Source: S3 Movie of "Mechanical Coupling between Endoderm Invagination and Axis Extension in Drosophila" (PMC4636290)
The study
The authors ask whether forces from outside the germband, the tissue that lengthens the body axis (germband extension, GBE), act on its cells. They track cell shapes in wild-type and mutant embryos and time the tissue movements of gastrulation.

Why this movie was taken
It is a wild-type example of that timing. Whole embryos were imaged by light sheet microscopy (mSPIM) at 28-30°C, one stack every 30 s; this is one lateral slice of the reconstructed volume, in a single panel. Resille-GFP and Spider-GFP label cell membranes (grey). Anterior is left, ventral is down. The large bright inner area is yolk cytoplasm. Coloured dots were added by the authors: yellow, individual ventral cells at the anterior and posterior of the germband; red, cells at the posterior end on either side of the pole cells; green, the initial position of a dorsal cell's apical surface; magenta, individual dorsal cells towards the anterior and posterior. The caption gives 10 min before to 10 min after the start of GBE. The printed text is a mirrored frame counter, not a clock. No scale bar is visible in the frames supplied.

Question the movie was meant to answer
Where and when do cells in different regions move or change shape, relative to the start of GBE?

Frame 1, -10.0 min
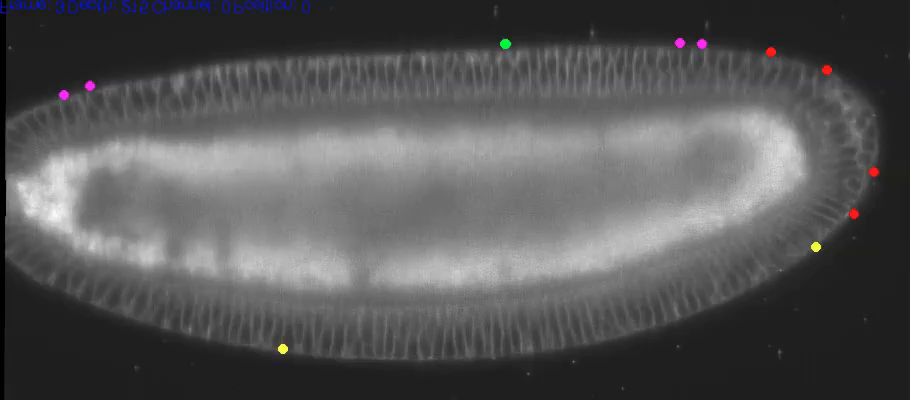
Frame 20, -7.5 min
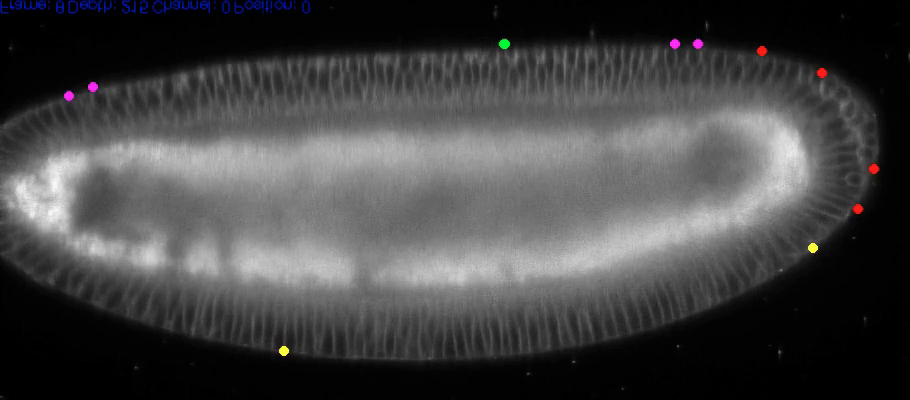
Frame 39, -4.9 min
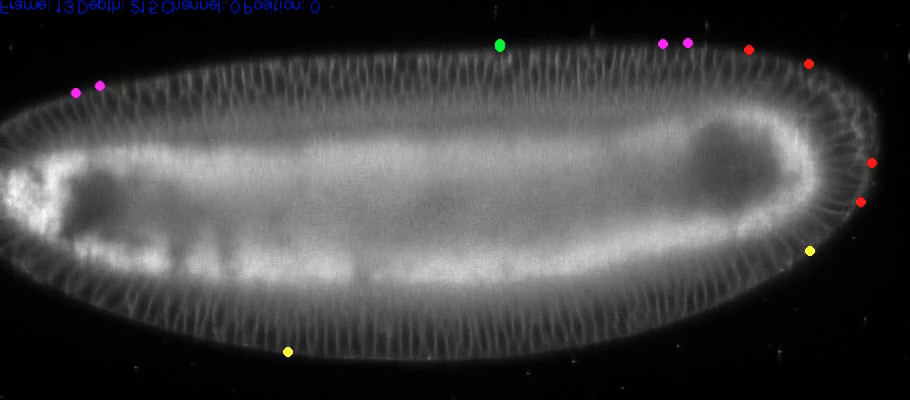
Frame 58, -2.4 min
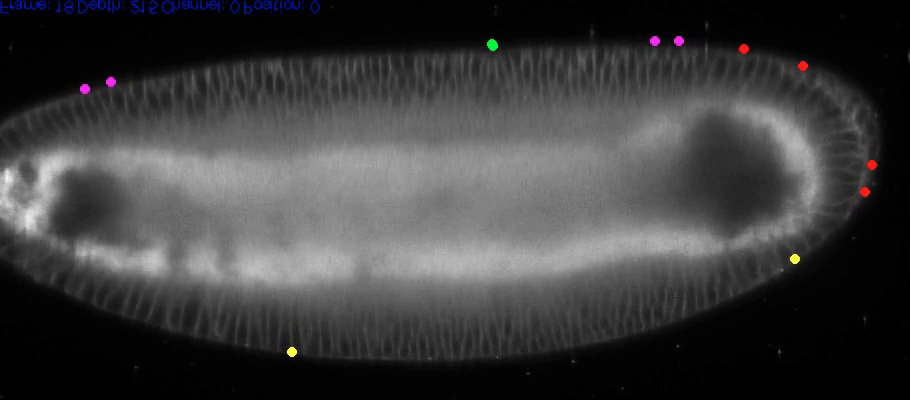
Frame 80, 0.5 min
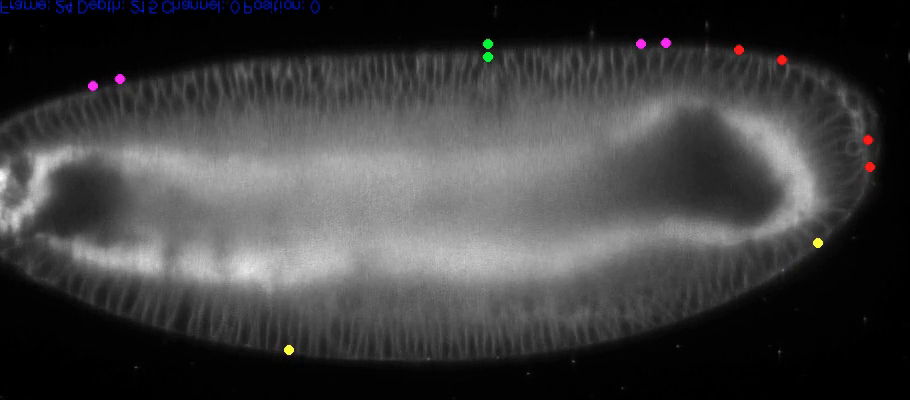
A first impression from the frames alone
A short posteroventral zone roughly doubles in length before GBE begins. Seen: the gap between these marks grows steadily from -10 min to nearly twice its starting length by about -1.5 min, while the ventral trunk shortens by several percent. It stops growing once the trunk begins to extend. Inference: a localised soft or stretched zone takes up opposing movements, the posterior end going dorsally and the posterior ventral cell going toward the trunk, so strain at the germband's rear exists before extension. Whether each cell elongates, or extra cells enter this plane from the side, is not resolved.

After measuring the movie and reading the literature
Rear underside of fly embryo stretches before extension
In one fly embryo, during the ten minutes before the body axis starts to lengthen, a short strip of cells at the rear underside stretches about one and a half to two-fold at its outer face and thins by almost half, as the tail tip slides up and the belly cells slide forward.

What cannot be tested comes first. There is one embryo and one plane, with no 3D tracking, no mechanics and no mutant in this view. The stretch is seen; its cause and the fate of the cells are inferred.

Before the germband extends, the epithelium at the rear underside is drawn out along the body axis. By the authors' dots, the gap between the posterior ventral mark and the mark just below the pole cells grows from 50 to 97 px by -2.4 min and peaks at 101 px at -0.4 min, while the ventral trunk chord shortens by 5.7%. Tracking membranes without the dots confirms a local stretch but a smaller one: 1.61x near the apical face, falling to 1.24x in the deepest band, against 0.86-0.88 in the trunk and about 1.0 in the posterior cap (12-13 of 16 overlapping seeds in the zone passed). Doubling is therefore an upper estimate. A weaker stretch, 1.07-1.25x, extends anterior to the marks.

The first reader left open whether cells stretch or extra cells enter. The layer between the marks thins from 57 to 32 px, and to 25 px at its centre, while trunk sites stay at 52-61 px. Length times thickness is nearly constant to about -3 min, and membrane peaks do not double. The simplest reading is that the same cells become longer and shorter in height. After about -3 min the area rises by some 40%, so entry of cells or lateral narrowing may then contribute.

Two movements coincide with it. To about -5 min the posterior side dominates, as cap and posterior dorsal marks slide together and the dorsal span shortens; from -5 to -2.4 min the ventral mark's anterior drift dominates. S4 shows the ventral shortening and its later reversal, but not the zone. The ventral red pair closes early, so endoderm constriction may add to the pull. Softness is untested.

The paper scores these dots only for onsets, starts its elongation maps at GBE onset, and draws only the endoderm as the source of pull. Streichan and colleagues describe the matching two-phase flow, with the longest paths at the poles; Fierling and colleagues describe the ventral sheet pulling on the polar caps. A stretched link between them is expected from those flows (inference). What is left is its local size, timing and thinning: real in this embryo, modest in interest, and worth checking in 3D and in twist and torso-like embryos.

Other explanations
1. Cells enter the plane from the side (0.1 as main cause before -3 min). Against: the layer thins and its in-plane area is steady to frame 54; peaks do not double. For: peaks range from 4 to 7 and area rises about 40% after frame 54, so entry, lateral narrowing or an oblique slice may matter late. Decisive test (3D tracking) not possible here.
2. Endoderm apical constriction alone pulls the zone (0.2). For: the red pair closes gradually from about frame 9-16, earlier than the paper's scored onset of -3.5 to -1.5 min. Against: it does not explain the yellow mark's anterior drift or the tracked cap keeping its overall length. Decisive test (torso-like or fog, lateral, before GBE) not supplied.
3. Hand-placed dots mislead (0.05 as full cause). Dots overstate the size (2.0x v up to 1.6x) but tracking and thinning do not depend on them.
4. Locally soft or actively flattening cells (0.2 as an added factor). Needs laser cuts; cannot be tested here.
5. Drift, fading or repeated frames: rejected (speck fixed; trunk thickness steady).

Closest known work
Nearest: PMC5843464 (Streichan 2018, opened, passages). Same: whole-embryo flow before the furrow with a dorsal sink and ventral source, then a swap; flow lines longest at both poles and shorter there in twist. Differs: no posteroventral stretch ratio or thinning in the passages read.
PMC9187723 (Fierling 2022, opened, passages). Same: contracting ventral sheet pulls on the polar caps. Differs: caps treated as anchors; this stretch not described in the passages read.
PMC4846315 (Rauzi 2015, opened, passages): stretching during furrowing, but quantified in the central 180 micrometres only.
PMC11081494 (2024, opened, passages): DV stretch of ectoderm from 10 min before GBE, and mesoderm slowing AP elongation; no posterior pre-GBE AP stretch in the passages read.
PMC13060839 (2026 preprint, opened, passages): posterior germband strongly stretched by endoderm pull during GBE, not before.
Left as new: the local size, place and time course of a pre-GBE posteroventral lengthening with matching thinning.

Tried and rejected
Dots alone: not trusted, since tracking gives less (1.24-1.61x). Seeds near arc 295-310 fail or correlate poorly, so the anterior edge of the zone is uncertain. The 3-10 px band is contaminated by debris and dots. S4 tested as a repeat: movement yes, zone no; several of its tracks correlate only 0.3-0.5. S1 starts too late. Outlining single cells was not attempted; cell number rests on coarse peak counts. Micrometre scale not applied. One-embryo data allow no statistics.

